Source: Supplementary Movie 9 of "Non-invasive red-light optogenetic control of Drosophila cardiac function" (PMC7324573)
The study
The authors express light-sensitive opsins in the fly heart (24B-GAL4 driver), illuminate intact animals with a 617 nm red LED, and image the beating heart at the same time by optical coherence microscopy (OCM), a label-free method using near-infrared light.

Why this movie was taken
It shows one early pupa expressing halorhodopsin (NpHR), an opsin used as an inhibitory tool, given a train of red-light pulses at 1 Hz with 80% duty cycle. Top panel: greyscale OCM cross-section at the heart, brightness being back-reflected light, not a fluorescent marker; the early pupal heart was imaged in its posterior segments. Structures are not labelled. Scale bars 20 µm. Bottom panel: a graph drawn as the movie plays, with Dimension-Z (µm, heart size in depth) in black against time, 0 to 10 s; the red square trace marks light on and off, and a small red star the current point. OCM acquisition was about 130 frames/s.

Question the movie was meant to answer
Does pulsed red light alter the beating of this heart, and if so, how and when relative to the pulses?

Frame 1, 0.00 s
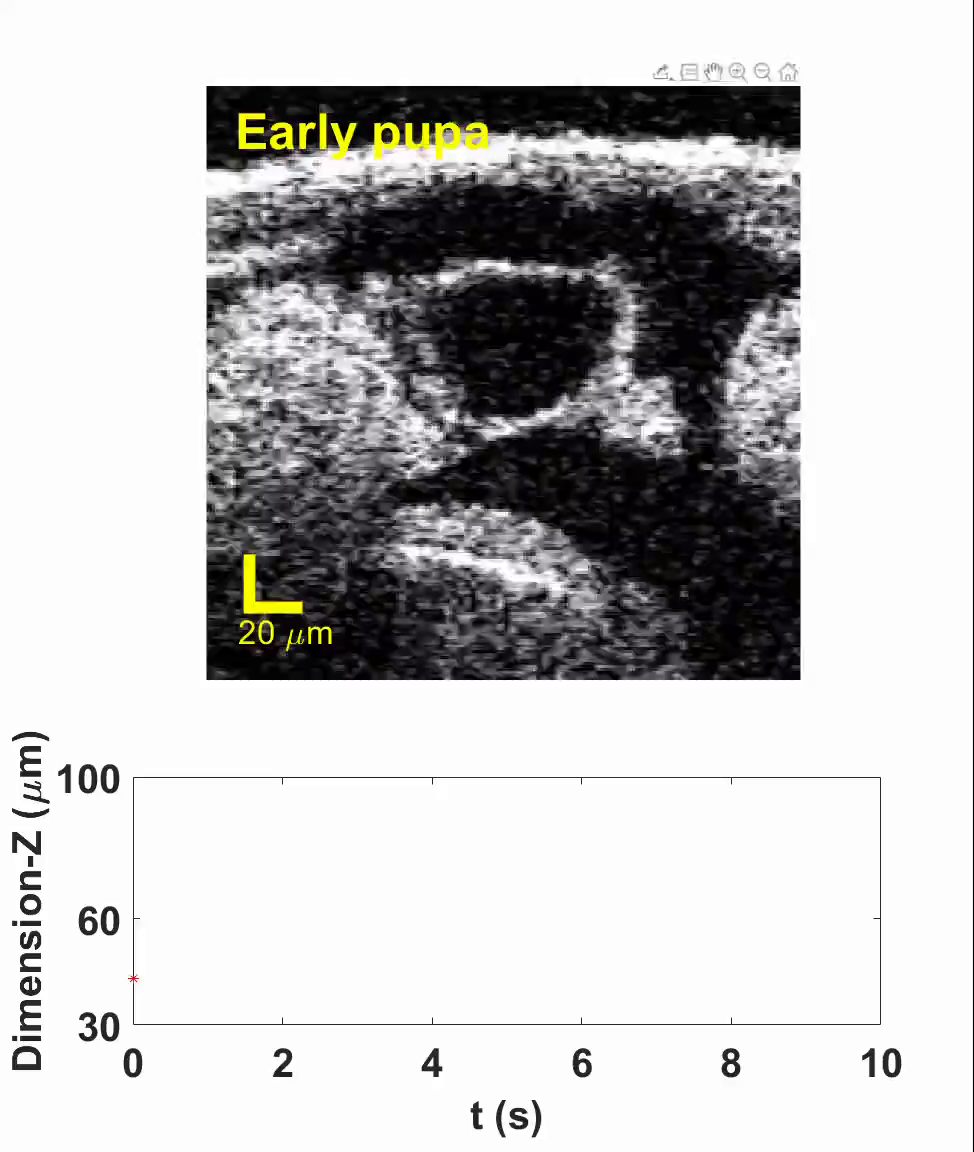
The dorsal heart of this early pupa is a muscular tube, cut here in cross-section. A thin wall of cardiomyocytes surrounds an open lumen, which looks dark because haemolymph scatters little near-infrared light. Cuticle lies above it. The grainy masses on either side are probably fat body, and the clump against the lower wall may be pericardial cells or attached tissue.

The fly heartbeat is known to be myogenic: muscle cells depolarise rhythmically, calcium enters and is released from internal stores, and the wall shortens and drives haemolymph along the tube. Relaxation and elastic suspension then reopen the lumen.

Halorhodopsin pumps chloride into cells when lit. In the cardiomyocytes it should hyperpolarise the membrane, hold it below threshold and favour relaxation. Each 1 Hz cycle would give about 0.8 s of light and 0.2 s of darkness, so the test is whether beats are suppressed during light and whether they return in the gaps.

For now the lumen is clearly open, with a depth of about 43 µm on the graph. That sits low on the plotted range, so the heart may be partly contracted, but one frame cannot establish its phase, and no light trace has been drawn yet. This tells us the starting size, not the rhythm.

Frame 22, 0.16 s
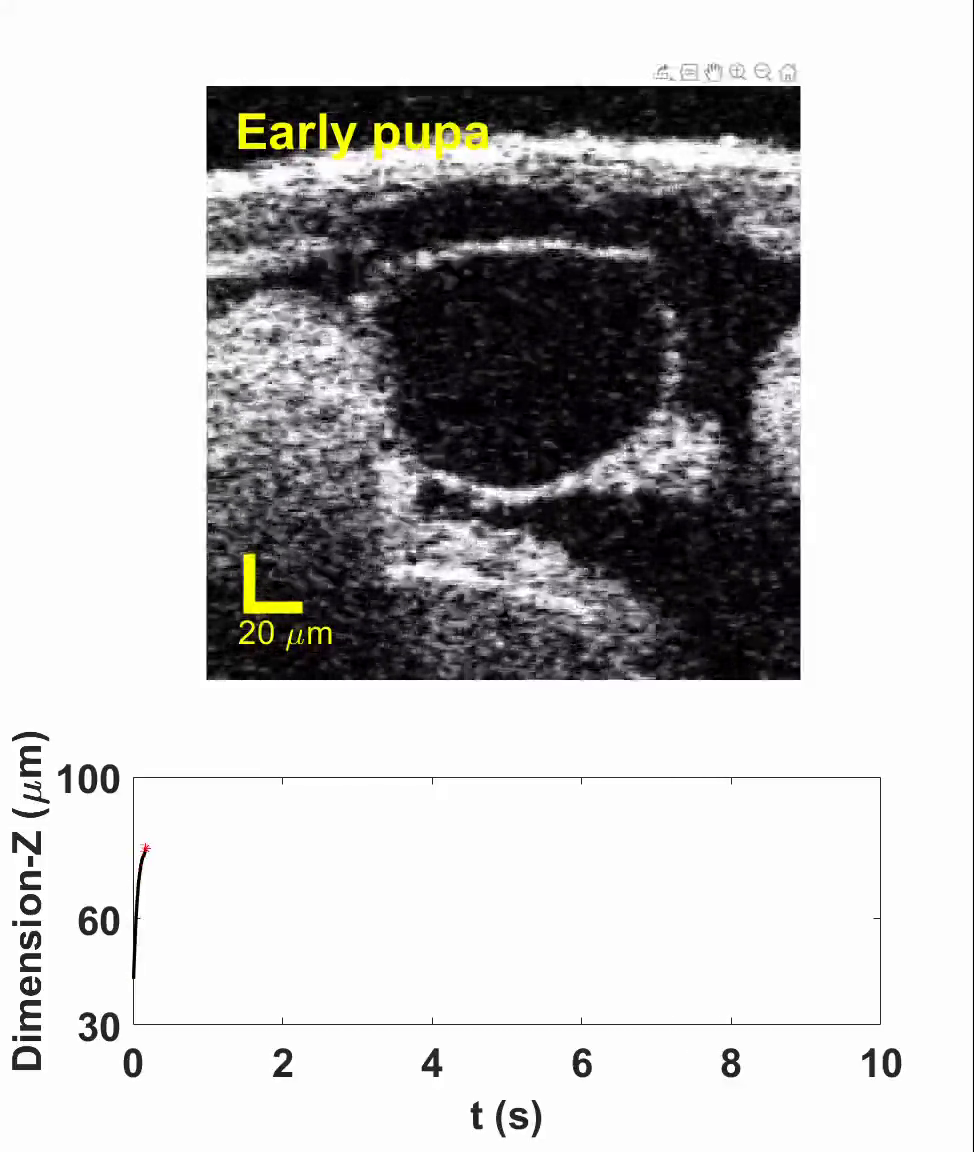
The heart is in diastole: its cardiomyocytes are relaxing and the tube is refilling. Depth nearly doubles, from about 43 to 80 µm in 0.16 s, which confirms that the movie opened with the heart contracted. More than half the gain comes in the first 0.05 s, then expansion slows. That fits quick release of muscle tension followed by elastic recoil approaching its limit. Underneath, calcium is probably being pumped back into the sarcoplasmic reticulum so that cross-bridges detach.

The ventral wall travels furthest, while the dorsal wall rises only slightly. The lumen also widens, and the tissue attached to the wall is carried along. The haemolymph space below narrows as the lumen grows. Haemolymph is presumably entering through ostia or along the tube, but neither route is visible. The side wall looks thinner and patchier, probably from stretch, though steep walls also reflect weakly.

No light pulse has been plotted, so this relaxation cannot be credited to halorhodopsin; an ordinary beat would look the same.

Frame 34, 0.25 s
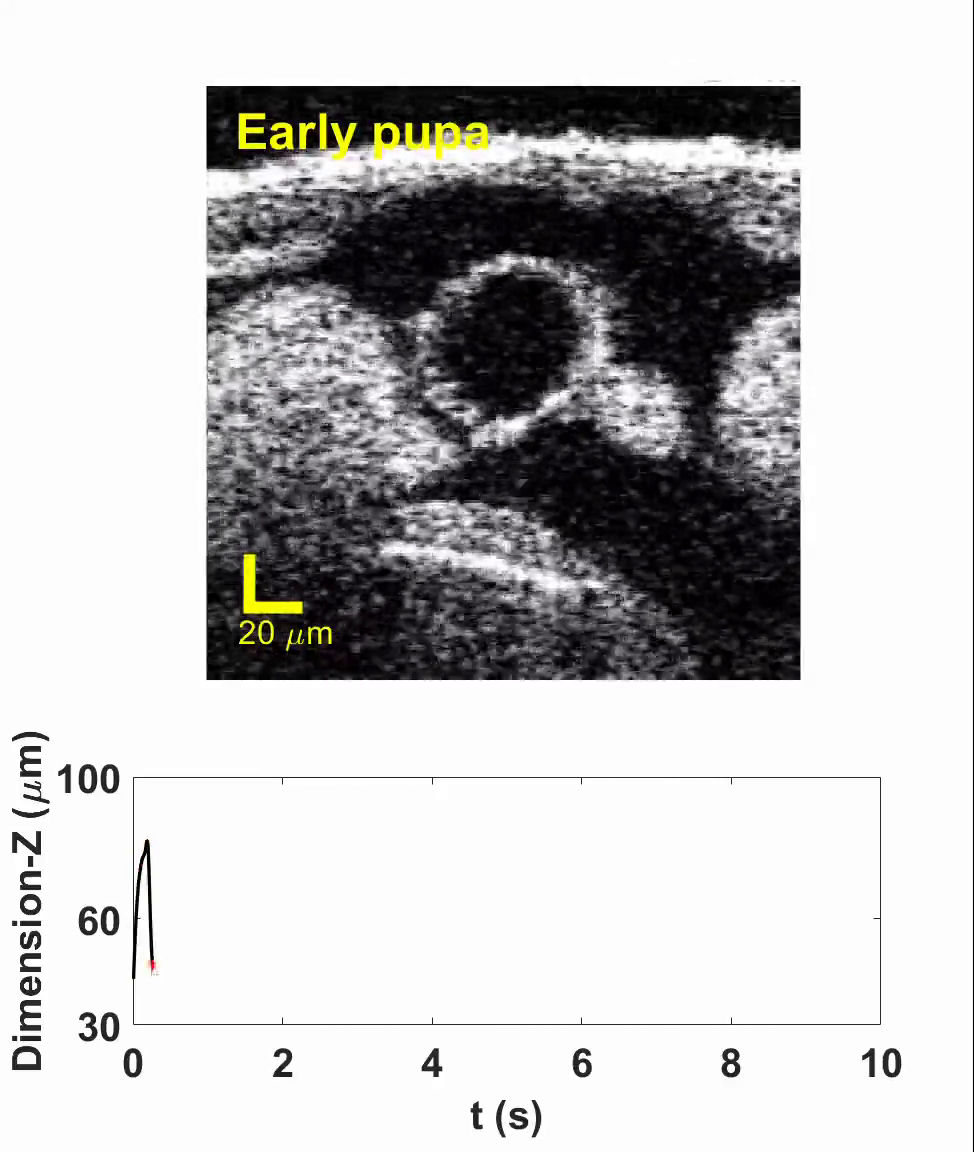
The cardiomyocytes have fired and the heart is now in systole. Filling ends at about 82 µm near 0.18 s, as the flat dorsal wall bows outward and the tube rounds up. This could be final filling, or pressure from early tension or a neighbouring contracting segment. Depth then falls to about 47 µm in roughly 0.06 s, much faster than the preceding refilling. Such a steep fall suggests near-synchronous activation around the ring, probably by an action potential and calcium release.

Lumen width also roughly halves, so the shortening is circumferential and must displace haemolymph along the tube, although flow is not visible. The wall thickens and looks more continuous, as expected when muscle shortens at constant volume; this supports stretch as one cause of its earlier patchiness. Attached tissue is drawn inward and the surrounding haemolymph spaces reopen.

Refilling and most of this contraction have taken 0.25 s, but neither end of the cycle has been seen, so a full beat must last longer and the rate must be below 4 Hz. With no light plotted yet, it serves as a spontaneous baseline for judging halorhodopsin.

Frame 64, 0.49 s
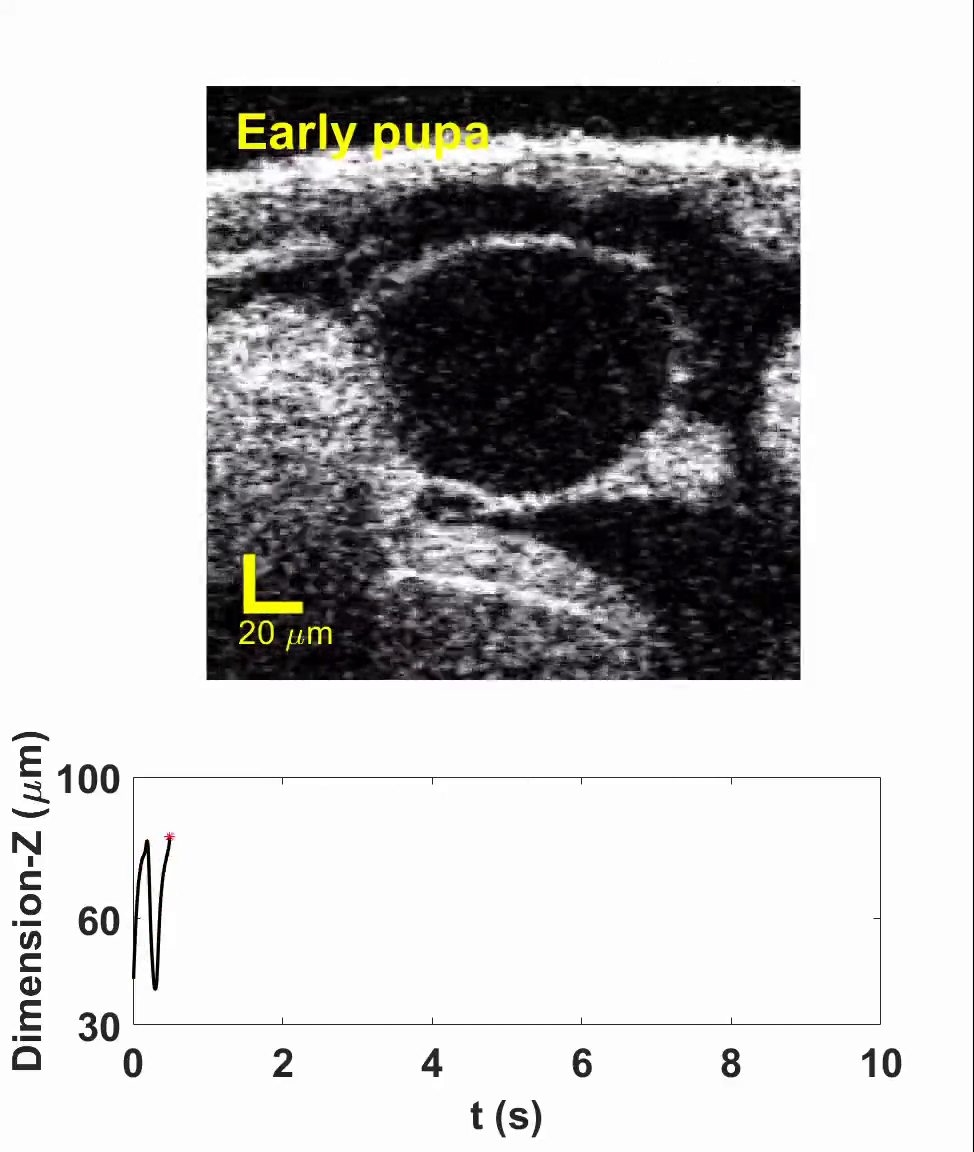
The heart completes its contraction and refills to slightly beyond its previous size, so the myogenic cycle repeats with no light pulse yet plotted. Systole continued past the last note: depth bottoms near 40 µm at about 0.29 s, roughly half the filled depth, with the wall at its thickest. Refilling then starts gently, peaks in speed around 0.32-0.37 s and slows, reaching about 83 µm now.

As the cardiomyocytes relax, the roof flattens between two dorsolateral corners while the floor descends. This suggests that tethers, probably the suspensory or alary attachments, pull the tube open as calcium is cleared.

Near the end, the roof bows out again and filling briefly quickens. The lumen's cross-section also grows by roughly a tenth in this last step, so the heart really gains volume and is not only changing shape. Its recurrence makes it part of each beat, perhaps haemolymph pushed in by a neighbouring segment that contracts earlier, though that segment is out of view.

Successive peaks are about 0.3 s apart, so the spontaneous rate is close to 3.3 Hz.

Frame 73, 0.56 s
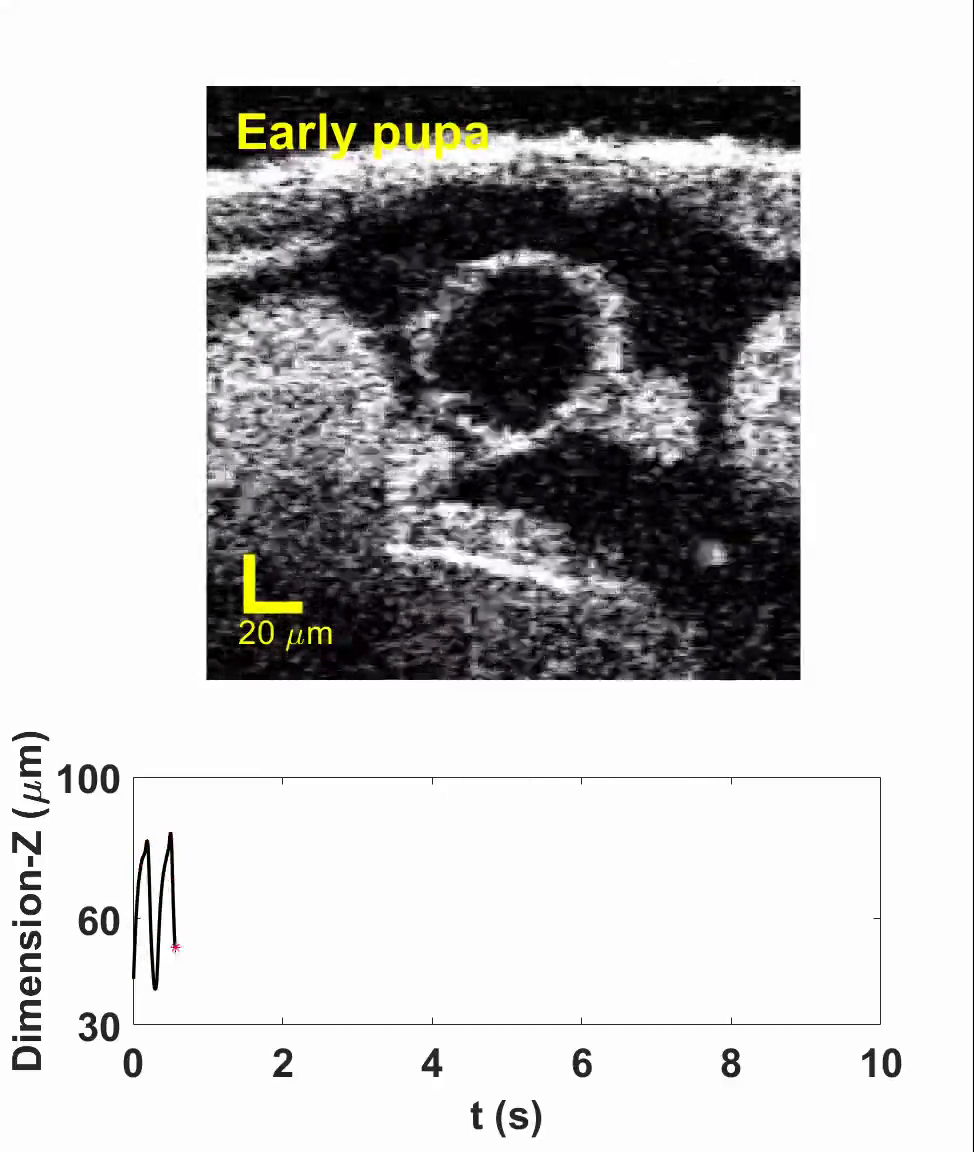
The cardiomyocytes fire again about 0.31 s after the previous beat and enter a second unprompted systole. Depth peaks near 84 µm at about 0.50 s, then falls to about 52 µm. The fall is steepest early and then slows, probably because the rapid calcium-triggered shortening is running into rising load as cross-bridges reach their shorter range.

The tube narrows from side to side before its depth drops, while the roof is still bowed out. Tension around a flattened ring would round it up this way, so I now favour early contraction over late filling for at least the last part of this rounding. The wall then thickens all round, and the ventral wall lifts off the tissue below.

A bright body appears briefly inside the lumen, and another later in the haemolymph outside. They are probably haemocytes or fat particles crossing the section, the first hint of flow, though their direction is unknown.

No light is plotted yet, so this still belongs to the baseline.

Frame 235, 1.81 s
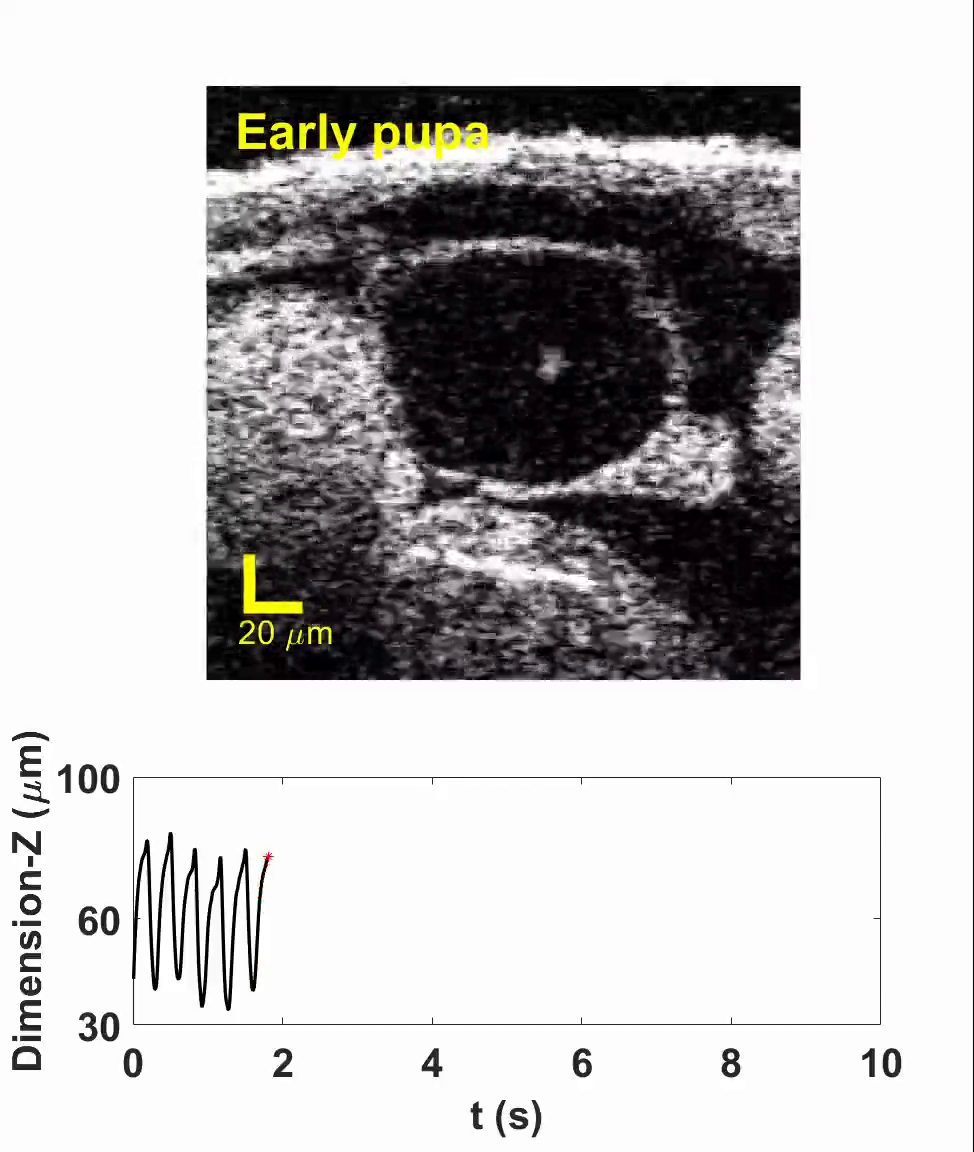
The heart keeps its own rhythm through four contractions and is nearly refilled again, with no light yet plotted. Peak-to-peak intervals vary between about 0.31 and 0.35 s, roughly 3 Hz, without a steady trend, so the unlit pacemaker has some natural jitter. Each stroke stays near 40-44 µm, but the third and fourth beats fill less (77-79 µm) and empty further (about 35 µm) before partly recovering. Filling, load or muscle tone may have shifted, though slight movement through the section could do the same. Any halorhodopsin effect must exceed this variation.

At similar depths, the tube is round while shortening (0.56 s) but flat-roofed and cornered early in refilling (0.97 s). This fits active ring tension in systole and lateral tethers reopening it in diastole. Two things happen around each peak. First the roof arches while the cross-section still grows by about 5-10%, which is real filling; then, as at 1.18 s, the tube narrows and rounds before depth has fallen far, which is early contraction.

Another particle, probably a haemocyte or fat particle, now lies within the lumen.

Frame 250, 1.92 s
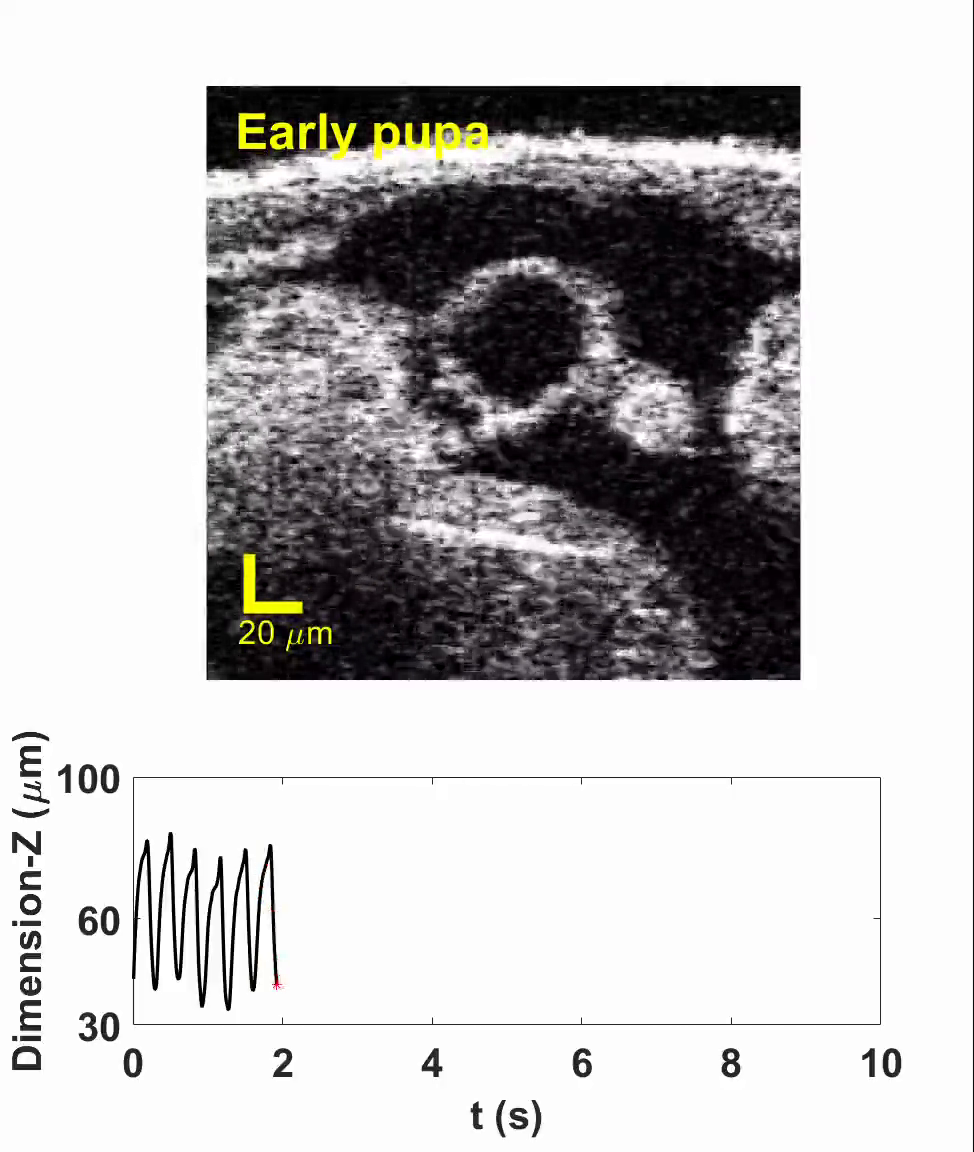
The cardiomyocytes fire a sixth time with still no light plotted, so this systole is also spontaneous. It begins about 0.33 s after the previous peak, keeping the rhythm near 3 Hz. Depth halves from about 81 to 41 µm in roughly 0.09 s, fastest in the middle and then slowing, as though activation builds and shortening then meets rising load.

The roof first arches and its corners disappear, with only slight narrowing; the whole ring then closes and thickens. Because lumen width also roughly halves, the cross-section falls to about a quarter of its filled area. Each stroke therefore moves proportionally more haemolymph than depth alone suggests.

The particle in the mid-lumen vanishes near peak filling, before much wall shortening, and two others appear briefly by the side wall mid-contraction. Haemolymph is probably carrying them along the tube through the section, in an unknown direction. The attached clump is drawn inward but stays joined by a strand, suggesting a pericardial cell tethered to the wall.

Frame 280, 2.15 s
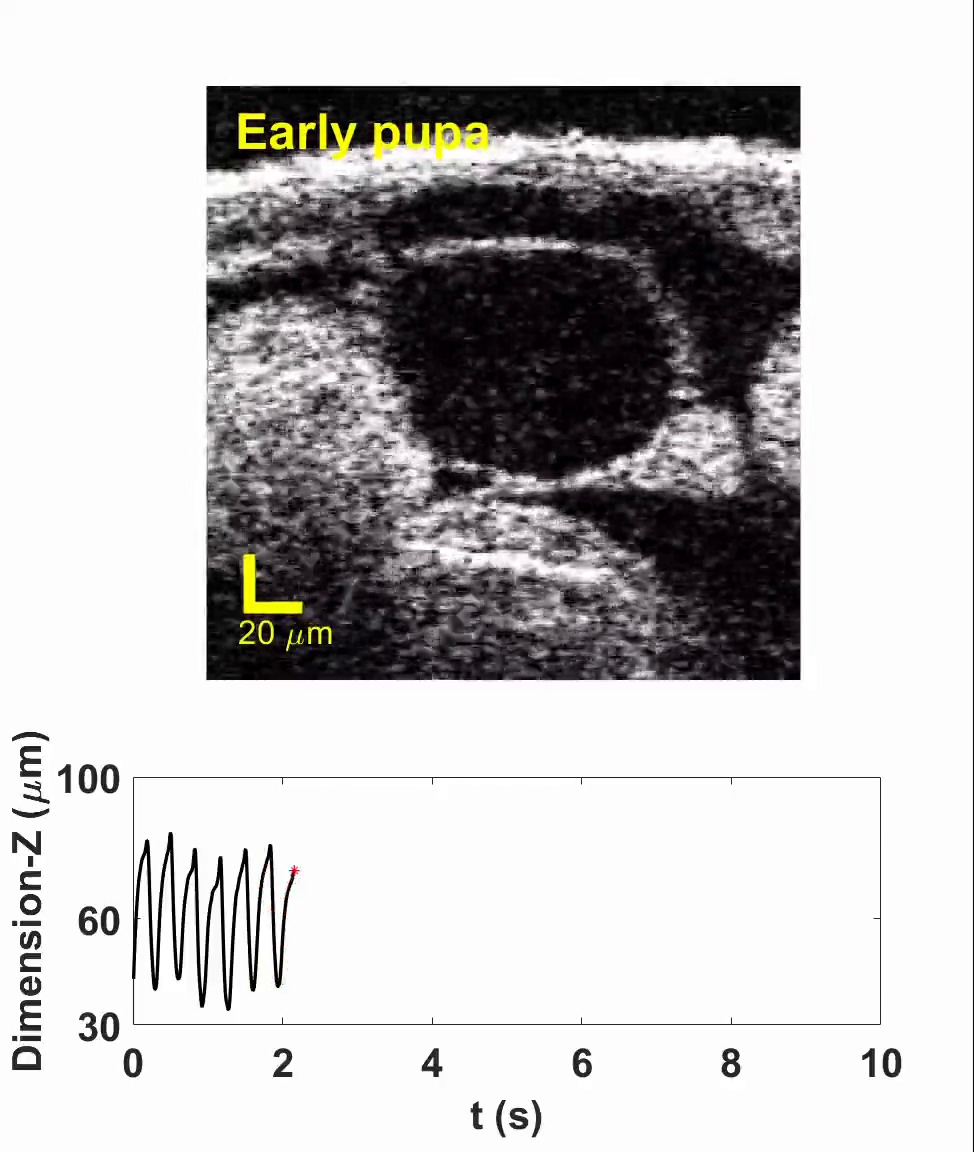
The cardiomyocytes relax and the heart refills, still with no light plotted, so this seventh diastole belongs to the baseline. Release begins sideways: by 1.96 s the lumen is about a third wider and its roof has flattened between dorsolateral corners, although depth has barely left its trough of about 41 µm. This order strengthens the case for lateral tethers, probably the alary or suspensory attachments, reopening the ring as cross-bridges detach. It also means that depth alone marks the start of relaxation slightly late.

The floor then descends quickly, taking depth to about 64 µm by 2.04 s, before filling slows near 70 µm as elastic recoil runs down. The attached clump, compact and rounded in systole, is drawn into a broad wedge against the stretched wall, supporting a firm mechanical link.

Depth now rises a little faster again, to about 74 µm, as in earlier late diastoles. The last peak was about 0.31 s ago, so another contraction is due soon, although filling remains below the previous 81 µm.

